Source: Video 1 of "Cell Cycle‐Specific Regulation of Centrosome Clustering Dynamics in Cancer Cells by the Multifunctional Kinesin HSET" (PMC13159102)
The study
The authors follow centrosome number, size and position through the cell cycle in cancer cell lines that carry extra centrosomes, and test the part played by the kinesin motor HSET, using live imaging, inhibitors, knockdown and purified proteins.

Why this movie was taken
It is part of the basic description of centrosomes in living cancer cells, with no drug or knockdown. A field of Hep3B cells (human liver cancer line) stably expresses CDK5RAP2, a protein of the pericentriolar material, tagged with the bright, photostable fluorescent protein mStayGold, at about one third of the endogenous level. Single panel, one channel in greyscale: bright spots are concentrations of tagged CDK5RAP2. There is no DNA, membrane or microtubule marker. Live spinning-disk confocal imaging, overnight, acquired as Z-stacks. The caption says two mitotic cells from it are used in figures; one of these figures runs from late G2 to mitotic exit. Frame interval is not stated; no clock or scale bar is visible in the frames seen.

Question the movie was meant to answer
Do the number, size and position of CDK5RAP2 spots in a cell change over time, and if so when relative to cell division?

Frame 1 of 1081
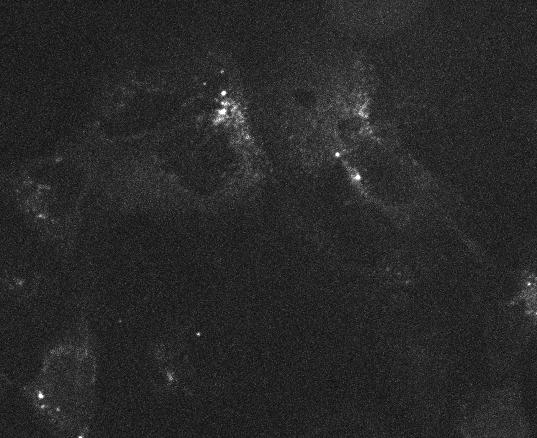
These human liver cancer cells organise microtubules around centrosomes: centriole pairs wrapped in pericentriolar material (PCM). CDK5RAP2 is part of that scaffold and helps recruit and activate γ-tubulin complexes, which nucleate microtubules. In a typical cycle, one centrosome duplicates once; before mitosis, PLK1-driven maturation enlarges the PCM of both, they separate to form the spindle poles, and the PCM shrinks again at exit. Cancer cells with extra centrosomes must gather them into two poles, a job in which the minus-end-directed kinesin HSET is implicated in other work. The movie asks whether CDK5RAP2 foci keep a fixed number, size and place, or change around division.

Most cells here look to be in interphase, with CDK5RAP2 dispersed in cytoplasm around dim, probably nuclear areas and no obvious pair of large opposed poles. Foci already differ within and between cells: one cell gathers several unequal spots beside its nucleus amid a granular cloud, with smaller ones outlying; a neighbour has two compact, separated foci; another, one large and a few small. The cloud is probably Golgi-associated CDK5RAP2 or small PCM assemblies. Without a centriole marker, a spot cannot be equated with a centrosome: small ones could be acentriolar PCM, and large ones several centrosomes packed together.

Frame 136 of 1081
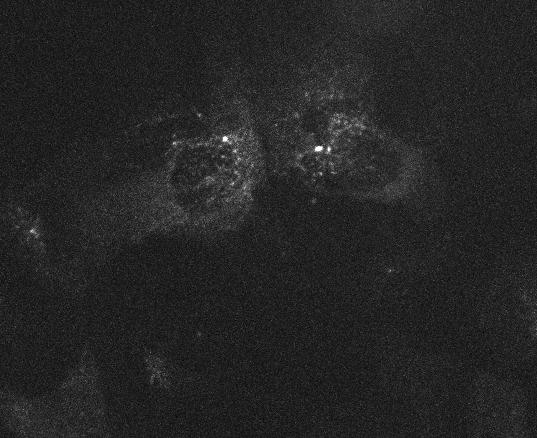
The cells in the centre are still in interphase, with dark nuclear areas still visible, yet their CDK5RAP2 foci are already being repositioned. In the right-hand cell, the two separated foci beside the nucleus draw together early in the interval, touch, separate enough to be seen as a close pair, then pack into one large elongated focus with a small companion. Fewer, larger spots here therefore probably reflect clustering rather than new PCM growth. Minus-end motors such as dynein or HSET, or linkers between centrosomes, could hold them together; the movie cannot say which.

The left-hand cell goes from several unequal foci to one dominant focus. Its granular cap loosens and spreads over the nuclear area; the ribbon-like form it took earlier favours Golgi-associated CDK5RAP2. The row of small puncta along its upper nuclear edge lies exactly where the flat, dim nucleus of an upper-left neighbour abuts it, so these spots may belong to either cell and should not be added to the left cell's count. Some lost spots, as in the cell at the lower left, may simply have left the focal range or the field, so falling counts alone do not prove merging.

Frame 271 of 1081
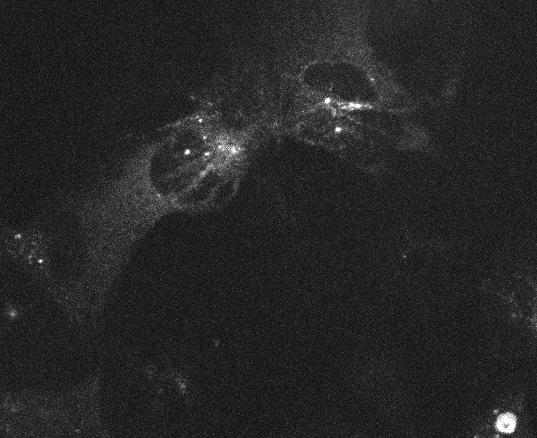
The clustering of CDK5RAP2 foci on the right proves temporary. The packed focus becomes a doublet, splits into two touching foci, then moves apart and stays apart, each focus compact. Two dark nuclear areas are now distinct there, one focus at the edge of the upper and the other over the lower. My earlier "one cell" may therefore be a binucleate cell or two overlapping neighbours, whose centrosomes only passed close by, so clustering is less secure. Premitotic separation is possible, but nothing yet looks like a spindle.

The left cell remains in interphase and keeps one main focus at the nuclear margin until about frame 201, after which granules partly hide it. From about frame 250 a new compact focus stands out over the nucleus, with smaller ones around it, and it brightens by the end. Dispersal of a cluster, new PCM assembly, or a centrosome entering the focal range could explain its appearance; the continued brightening favours PCM growth. The granular signal condenses into ribbons, then a cap with streaks radiating across the nucleus, probably Golgi material and cytoplasm filling nuclear folds, perhaps shaped by microtubules.

The bright ring at the lower right looks too small for a mitotic cell; it is probably a dying cell or fragment.

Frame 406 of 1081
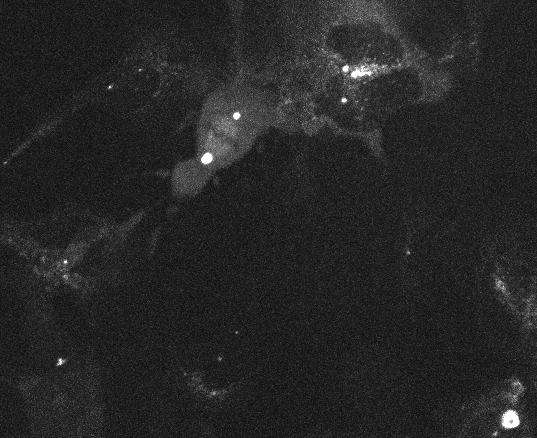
The left cell enters mitosis and builds a bipolar spindle with unequal poles. One CDK5RAP2 focus grows about seven-fold in signal by about frame 340 while the nucleus still excludes the protein, so most PCM is added before the envelope opens. This fits late-G2/prophase maturation, probably PLK1-driven, though the merging of nearby foci could add to it. Meanwhile the granular, probably Golgi-associated signal disperses, as expected when the Golgi breaks up.

The dark nucleus then disappears at about frames 337–343, indicating envelope breakdown, and a hazy spindle-like signal links the large focus to two small ones opposite. Those two become one by about frame 361, consistent with clustering of extra centrosomes into a pole; CDK5RAP2 binds HSET and promotes such clustering in other cancer cells (PMC4802056), but dynein could also do it. The small pole gains PCM only after breakdown, whereas the large one loses about 40% of its peak signal, so they end about two-fold apart. One may hold more centrosomes or simply more PCM. Dark gaps between them are probably chromosomes. The cell retracts, but the constriction lies beyond the larger pole, so it is not a cytokinetic furrow.

The right-hand nuclei stay intact with small foci, so the growth is specific to the dividing cell. The left cell's scattered foci at frame 271 were probably already late G2.

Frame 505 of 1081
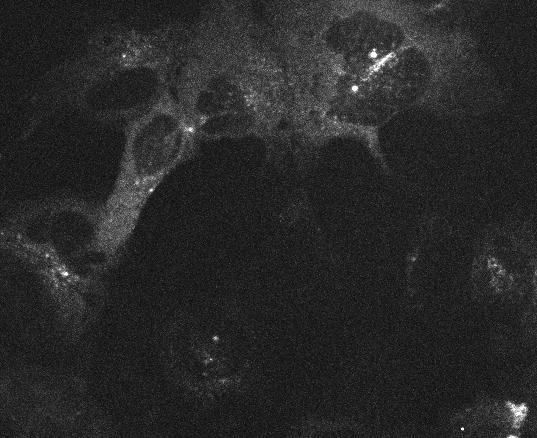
The left cell completes mitosis, and its daughters dismantle the PCM they inherited. Division is fast: the cell splits between the two poles, giving each daughter one focus, much larger in the lower daughter. As nuclei reform and again exclude CDK5RAP2, that large focus becomes irregular, stretches along the nuclear edge and shrinks to a few small puncta; the upper daughter's focus fades sooner. In other systems, falling mitotic kinase activity weakens the PCM scaffold and microtubule pulling fragments it, which would fit. Puncta could be PCM fragments or extra centrosomes declustering.

A separate pair of bright patches appears between the daughters, persists and later dims. Their place suggests intercellular-bridge microtubules or Golgi reassembling on the bridge side, so they should not be counted as centrosomes.

The lower daughter respreads into a long process. The right-hand cell or cells, still in interphase, keep compact foci, so the collapse follows mitotic exit, not bleaching.

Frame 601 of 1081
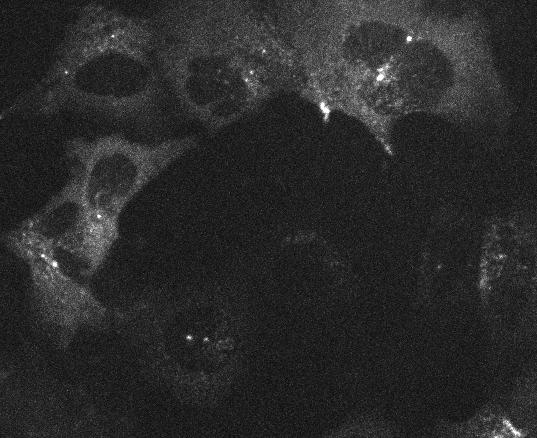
The two daughters settle into G1-like interphase, each keeping only small CDK5RAP2 foci, so the large mitotic PCM is not rebuilt. In the lower daughter the scattered puncta thin out, leaving one small focus that stays near the nucleus, on the side away from its sister; regathering of fragments, their loss, or puncta leaving focus could each explain this. The upper daughter shows mostly a granular cloud, then a few small foci beside its lobed nucleus. The bright bridge spot vanishes early and the sisters draw apart on a thinning process, which fits bridge disassembly, though abscission itself cannot be seen.

The right-hand nuclei now seem to share one cytoplasm, favouring a binucleate cell. One focus moves to the nuclear rim; the other stays beside the ribbon between the nuclei, probably Golgi, which becomes compact. Bright points at this cell's free edge grow as the edge retracts, so they are probably protein concentrated in retraction tails, not centrosomes.

In the upper-left neighbour, two foci separate around the nucleus without enlarging, so separation alone need not signal mitosis.

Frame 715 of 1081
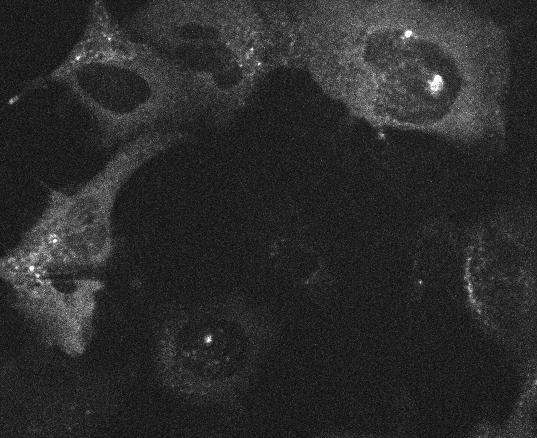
The binucleate right-hand cell now appears to be preparing for mitosis. The focus between its nuclei loses its ribbon-like surroundings early, moves over the larger nucleus, and from mid-interval swells into an irregular, multi-lobed mass; the rim focus enlarges only modestly. Both nuclei still exclude much of the CDK5RAP2, so this resembles the late-G2/prophase maturation seen in the left cell, probably PLK1-driven, with Golgi dispersal alongside. The lobes suggest several clustered centrosomes as well as added PCM, though without a centriole marker these cannot be separated. No spindle is visible yet.

The daughters keep small foci, so growth is again confined to one cell. In the dim cell at the bottom, two unequal foci give way to one brighter focus, probably through clustering, although one could have moved behind the other.

The right-hand cell's bright edge points mostly vanish as its margin smooths, supporting retraction tails. The upper-left neighbour's foci come closer again, so their separation was not premitotic.

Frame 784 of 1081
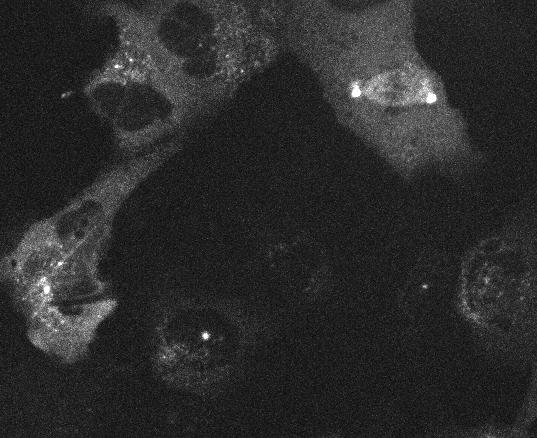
The right-hand cell enters mitosis and builds a bipolar spindle with two nearly equal poles. The multi-lobed focus first compacts at the nuclear edge. The rim focus then swells to a similar size while the nucleus still excludes CDK5RAP2, so the two foci mature out of step but catch up before the envelope opens. Compaction of the lobes would fit tighter clustering of extra centrosomes, perhaps by HSET or dynein, though rearranged PCM could look the same.

From about frame 749 both foci slide inward over the still-dark nucleus and approach each other. Nuclear exclusion vanishes only at about frames 757–761, when their signal peaks and faint halos, probably asters, surround them. They are then driven apart to opposite poles by about frame 771, with CDK5RAP2 along the spindle between them, and each pole's focus begins to lose signal. From about frame 777 one pole sends an arm of CDK5RAP2 along the nearby cell edge and the other a short spur; by the end the arm is already fading. This could be loosened PCM, or microtubules carrying the protein, pulled toward the cortex. A dark central zone probably marks chromosomes near metaphase; no anaphase is visible. Before breakdown the nuclear areas look joined, so "binucleate" may have been one lobed nucleus.

The interphase neighbours keep smaller foci, so the enlargement again accompanies mitotic entry.

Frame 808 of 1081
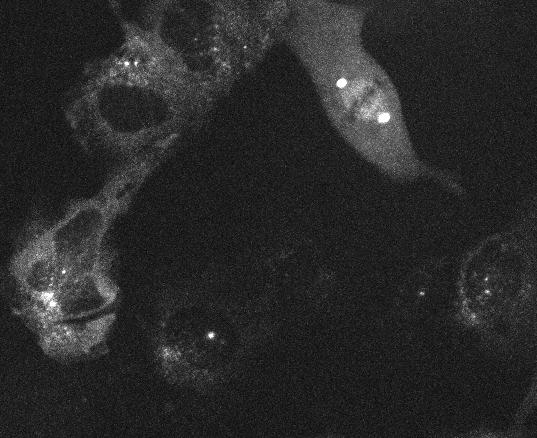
The right-hand cell settles into a compact metaphase spindle and turns it toward its own long axis. The spindle, at first lying across the cell, swings by about 40 degrees, mostly in the first half of the interval, while its poles draw about a fifth closer and the cell narrows, leaving a thin retraction tail. In other cells, cortical dynein pulling on astral microtubules orients the spindle, so this is the likely cause, although the changing cell shape may help. The shorter spindle could reflect a shifted balance of microtubule forces or a tilt out of the imaging plane.

The dark zone sharpens into a band across the spindle, supporting chromosome alignment; clear anaphase is not yet visible. The spurs at the poles are drawn in within a few frames, leaving two rounded foci, consistent with final clustering of centrosomes or PCM, possibly by HSET or dynein. The poles stay fairly similar, but each loses roughly a third of its CDK5RAP2 signal over the interval and holds about half of its amount at envelope breakdown. PCM is thus near its maximum on mitotic entry and partly shed or compacted by metaphase, though depth changes as the cell narrows may contribute. Neighbouring interphase cells still keep smaller foci.

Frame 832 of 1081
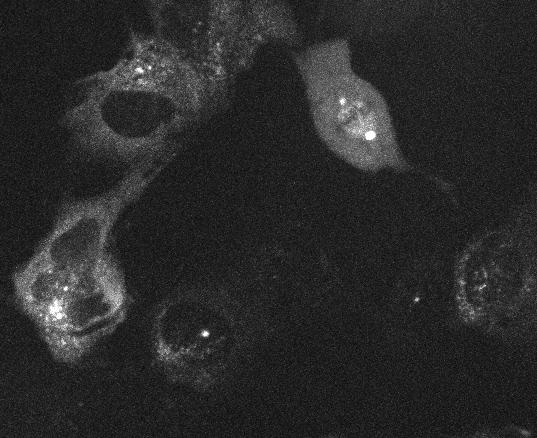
The right-hand cell remains in metaphase, but its spindle probably now tips out of the imaging plane. The upper pole's CDK5RAP2 focus keeps its size at first, then dwindles steadily over the second half to a small spot, while the opposite pole stays large. Over the same period the poles appear about a quarter closer together, and the dark chromosome band loses its straight edge and becomes curved and broken, as a plate seen obliquely would. The in-plane axis also keeps turning toward the cell's long axis, so astral pulling may still be at work, while the cell shortens and rounds and its tail thins.

One-sided PCM loss is the alternative, but PCM normally disassembles at both poles after anaphase, and here the poles do not separate. The apparent inequality should therefore not yet be read as a real size difference. Tilt also becomes the better explanation for the earlier shortening. Interphase neighbours keep their small foci.

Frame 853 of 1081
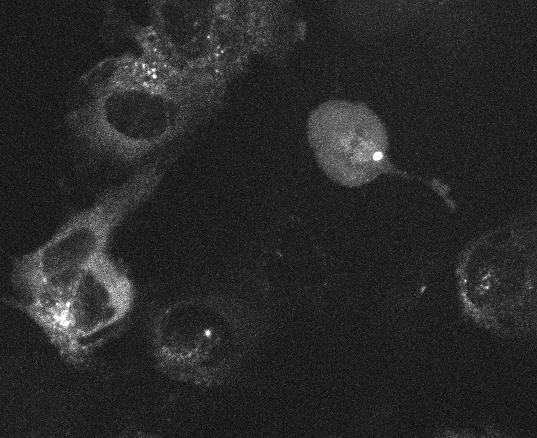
The right-hand cell completes its rounding while still apparently in metaphase. Its broad upper process shortens steadily and is absorbed by about frame 849, leaving an oval body held by a thin tail. Actomyosin contraction with loss of adhesion is the usual cause in other cells. The large CDK5RAP2 focus ends close to the cortex at the tail's base. In other cells, cortical dynein pulls spindle poles toward retraction fibres, which would fit, but the contracting cell edge may simply have approached the pole.

The opposite focus is no longer distinct by about frame 839, although spindle-like haze persists on both sides of the dark chromosome band until the end, when the band blurs. A tilted spindle in a taller cell, with one pole beyond the imaged depth, still explains this best, but real PCM loss is not excluded. No anaphase is visible.

In the upper-left interphase neighbour, a few unequal foci become several small, similar puncta, suggesting that clusters can loosen outside mitosis.

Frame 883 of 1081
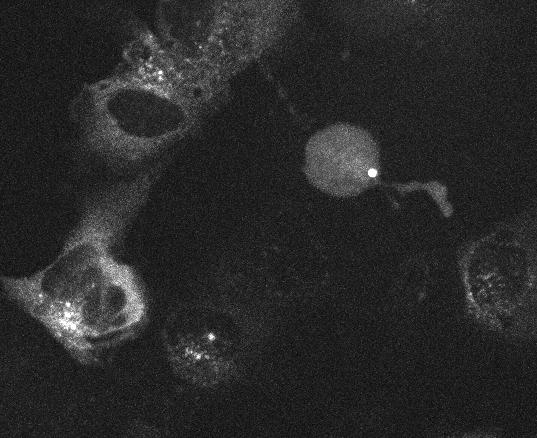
The right-hand cell finishes rounding and stays in mitosis. Its oval body becomes almost circular in outline by about frame 868, consistent with cortical tension and osmotic pressure, while a faint fibre toward the upper-left neighbours and a second one beside the tail appear, probably retraction fibres marking former attachments. The tail thickens, so cytoplasm is retained or pushed there.

The visible pole remains one compact CDK5RAP2 focus at the tail's base, right against the cortex. Its continued hold there favours cortical pulling over chance contact, though this remains a guess. The second pole stays unseen. Spindle haze beside the visible pole persists to about frame 881, then fades abruptly by frame 883. A tilt or loss of focus could do this, but so sudden a change would also fit the spindle reorganising at anaphase onset; no chromosome separation, furrow or reforming nucleus is visible yet.

At the lower left, the first-divided cell's lower daughter now lies against and partly over its neighbour, and cytoplasmic clefts mark out several nuclear areas. At least two nuclei are therefore seen together, although folding of one of them may add clefts. The dim bottom cell keeps its main focus while granules beside its nucleus brighten into puncta, perhaps Golgi-associated CDK5RAP2, small PCM assemblies or material entering focus.

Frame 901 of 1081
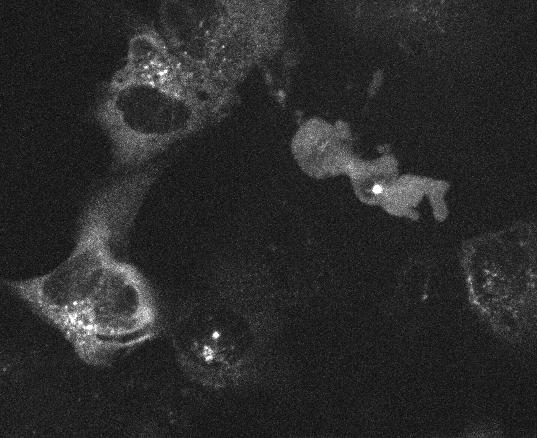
The right-hand cell enters anaphase and divides, carrying its two CDK5RAP2 poles into opposite daughters. By frame 889 the round body starts to elongate and the missing pole reappears faintly in the far half, so that pole was never lost, supporting tilt or defocus. Dark patches, probably the segregated chromosomes, lie beside the poles from about frame 889, with diffuse CDK5RAP2 left between them. A furrow indents the cell by about frame 892 and narrows to a neck by frame 901, consistent with RhoA-driven actomyosin contraction, although complete separation is not visible. Loss of the spindle haze at frame 883 was therefore probably anaphase onset.

The lower pole stays compact at its late-metaphase size, so the furrow forms before its PCM visibly shrinks further. The upper pole is much dimmer and ends as faint streaks, which could mean earlier PCM disassembly or residual defocus.

Blebs form as the cell divides, and the lower daughter pushes cytoplasm into the old tail, probably respreading along its retained attachment.

In the dim bottom cell, still in interphase, scattered puncta gather into a tight cluster near the main focus, without any sign of mitosis.

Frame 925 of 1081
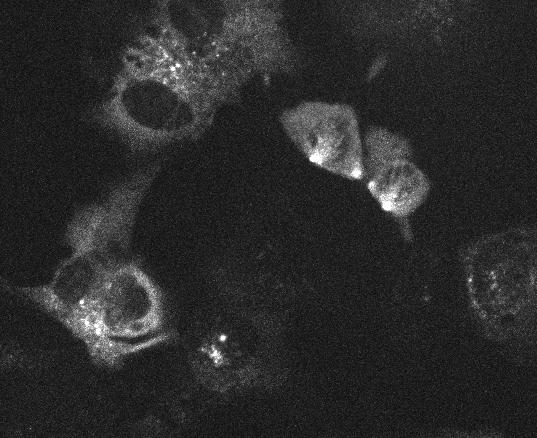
The right-hand cell's daughters pass through late cytokinesis and begin to take apart their mitotic PCM. The neck thins to a narrow bridge by about frame 909, blebbing subsides, and both cells start respreading, the lower through a thin sheet beside its sister. Its earlier arm is pulled in by frame 909, so it was probably a transient protrusion rather than respreading.

The upper daughter's focus returns and brightens by frame 913, which makes defocus the better explanation for its earlier dimness. Both foci move to the cortex on the same side of the pair. The lower one shrinks and loses its round outline, and each gains a diffuse CDK5RAP2 cloud. Weakening PCM could be shedding protein, or Golgi could be reassembling there.

Paired patches brighten at the two ends of the bridge, as in the left cell's division, so they recur at mitotic exit. Golgi twins or bridge microtubules could explain them. Dark streaks probably mark reforming nuclei; abscission cannot be judged.

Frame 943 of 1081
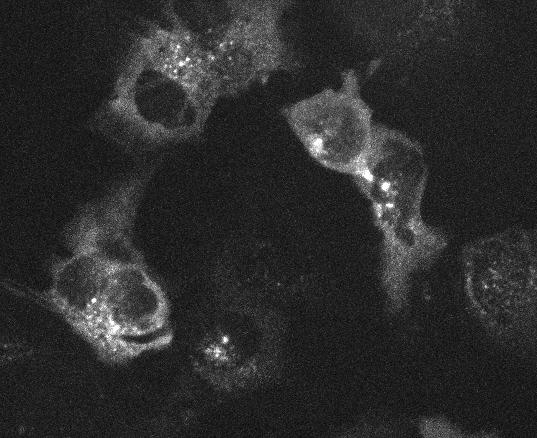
The right-hand cell's daughters leave mitosis, and the lower one splits its single inherited pole into several CDK5RAP2 foci. Until frame 934 its signal is an irregular mass along the cortex. By frame 937 a compact focus lies nearer the bridge with a smaller one below, and by frame 943 several unequal foci line the now dark, reforming nuclear area. Extra centrosomes released from their mitotic cluster could explain this, as could microtubule pulling on weakening PCM; cell flattening may also have brought foci into view. The upper daughter keeps one smaller, irregular patch beside its rounded nucleus, so the nearly equal poles are inherited differently.

The lower daughter respreads steadily down the old tail, and the upper extends a protrusion late, probably along retained adhesions. The paired bridge patches give way to one elongated spot on the neck as the sisters close up, which favours bridge microtubules or midbody material over Golgi. Dark compartments at the lower nucleus's far end could be nuclear lobes, micronuclei or vacuoles.

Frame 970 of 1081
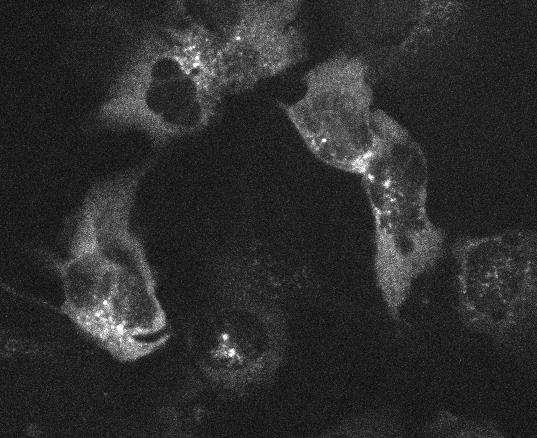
The right-hand cell's daughters continue into early G1 and take apart their mitotic PCM in different ways. In the upper daughter, the irregular CDK5RAP2 patch loses its diffuse cloud by about frame 952, leaving one small compact focus and a few faint puncta beside the nucleus. The cloud was therefore probably loosened outer PCM around a more stable, perhaps centriolar, core. The lower daughter keeps several foci, but its largest dims and by frame 970 smaller puncta string along the nuclear edge. Further PCM fragmentation would fit, as would extra centrosomes spreading apart as their PCM shrinks.

The elongated bridge signal shrinks to a small spot from about frame 957, while a granular patch emerges on the upper daughter's side. Midbody material and reassembling Golgi may thus both have contributed. The upper daughter spreads a broad sheet away from its sister, and the lower keeps its tapered process; both stay in contact, so abscission remains unresolved.

Interphase neighbours keep their foci, so this shrinkage is not bleaching.

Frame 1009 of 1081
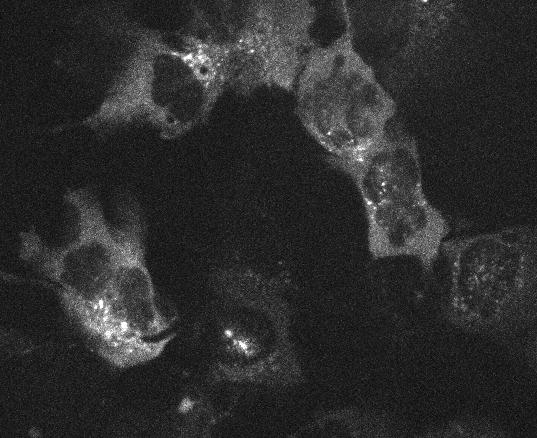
The right-hand cell's daughters settle further into G1, their mitotic PCM reduced to small CDK5RAP2 foci. In the lower daughter, two prominent foci at frame 977 give way to small puncta strung over the nuclear area. They briefly look like one brighter focus around frames 996–1003, then separate again, so the spot count fluctuates while the trend is toward smaller foci. Cytoplasmic microtubules probably move them, though shifts in focal depth could alter the count. The upper daughter keeps only faint puncta beside its nucleus, and the bright patch near its sister loosens, probably Golgi-associated material dispersing.

The lower daughter's dark compartments now resemble an upper nucleus and a lobed lower one, favouring nuclear lobes or multinucleation over vacuoles. Its tapered process retracts to a broad, concave edge, while the upper daughter spreads to meet its neighbours.

In the dim bottom cell, the main focus and nearby cluster tighten into a short row beside a still-dark nucleus: clustering without visible mitotic entry.

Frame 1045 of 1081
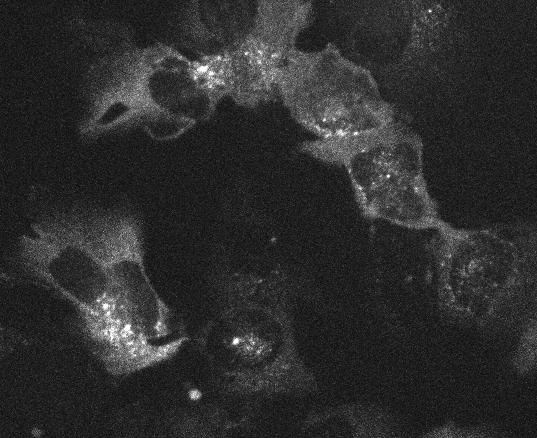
The right-hand cell's daughters stay in G1-like interphase with small CDK5RAP2 foci, and the lower one now changes its direction of spreading. From about frame 1021 it extends a sheet into the open space beside its sister, while its broad far end draws in to a narrow contact with the dim right-hand neighbour. Rac-driven actin protrusion with contraction elsewhere would fit. Its string of puncta gives way to one small focus among fainter specks, so the mitotic PCM is not rebuilt. In the upper daughter, the granular patch becomes a curved band at the nuclear edge facing its sister, probably Golgi-associated CDK5RAP2; a small focus there stands out briefly, then becomes hard to tell from the granules.

In the dim bottom cell, the tight row noted at frame 1009 loosens into one bright focus beside a granular cloud, so that clustering was temporary. Loss of cohesion or PCM dispersal could explain this, as could focal shifts.

The two lower-left cells, the first-divided cell's lower daughter and its neighbour, fill their separate protrusions into a continuous sheet. Their two nuclei now lie clearly side by side, and bright puncta stay gathered beside them without a mitotic-sized focus, so this long-exited daughter has not rebuilt its PCM either.

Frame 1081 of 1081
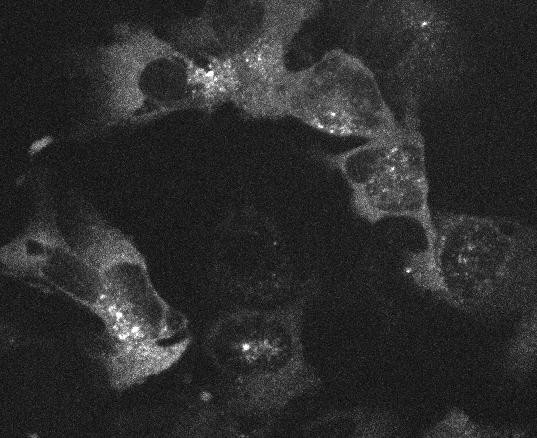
The right-hand cell's daughters end the movie in interphase with only small CDK5RAP2 foci, while the lower one reverses its spreading. Its sheet beside the sister, noted at frame 1045, is withdrawn by about frame 1063, so it was a transient protrusion. At the opposite end, its narrow contact widens into a cytoplasmic pad against the dim neighbour, connected by a thin strand, probably through renewed actin protrusion there. A gap opens between the sisters, but they still touch.

The lower daughter's focus briefly becomes a close pair around frame 1057, then looks single again. In the upper daughter, one focus stands out beside the granular band from about frame 1063, which supports a small centrosomal focus distinct from Golgi-associated signal. The dim bottom cell keeps its main focus without entering mitosis.

Across both divisions, the main foci enlarge before envelope breakdown and peak around it, lose roughly 40–50% of that signal by metaphase while staying far above interphase size, and shrink to small puncta after anaphase. Their number and position also shift in interphase, although depth changes and the lack of a centriole marker limit counting.

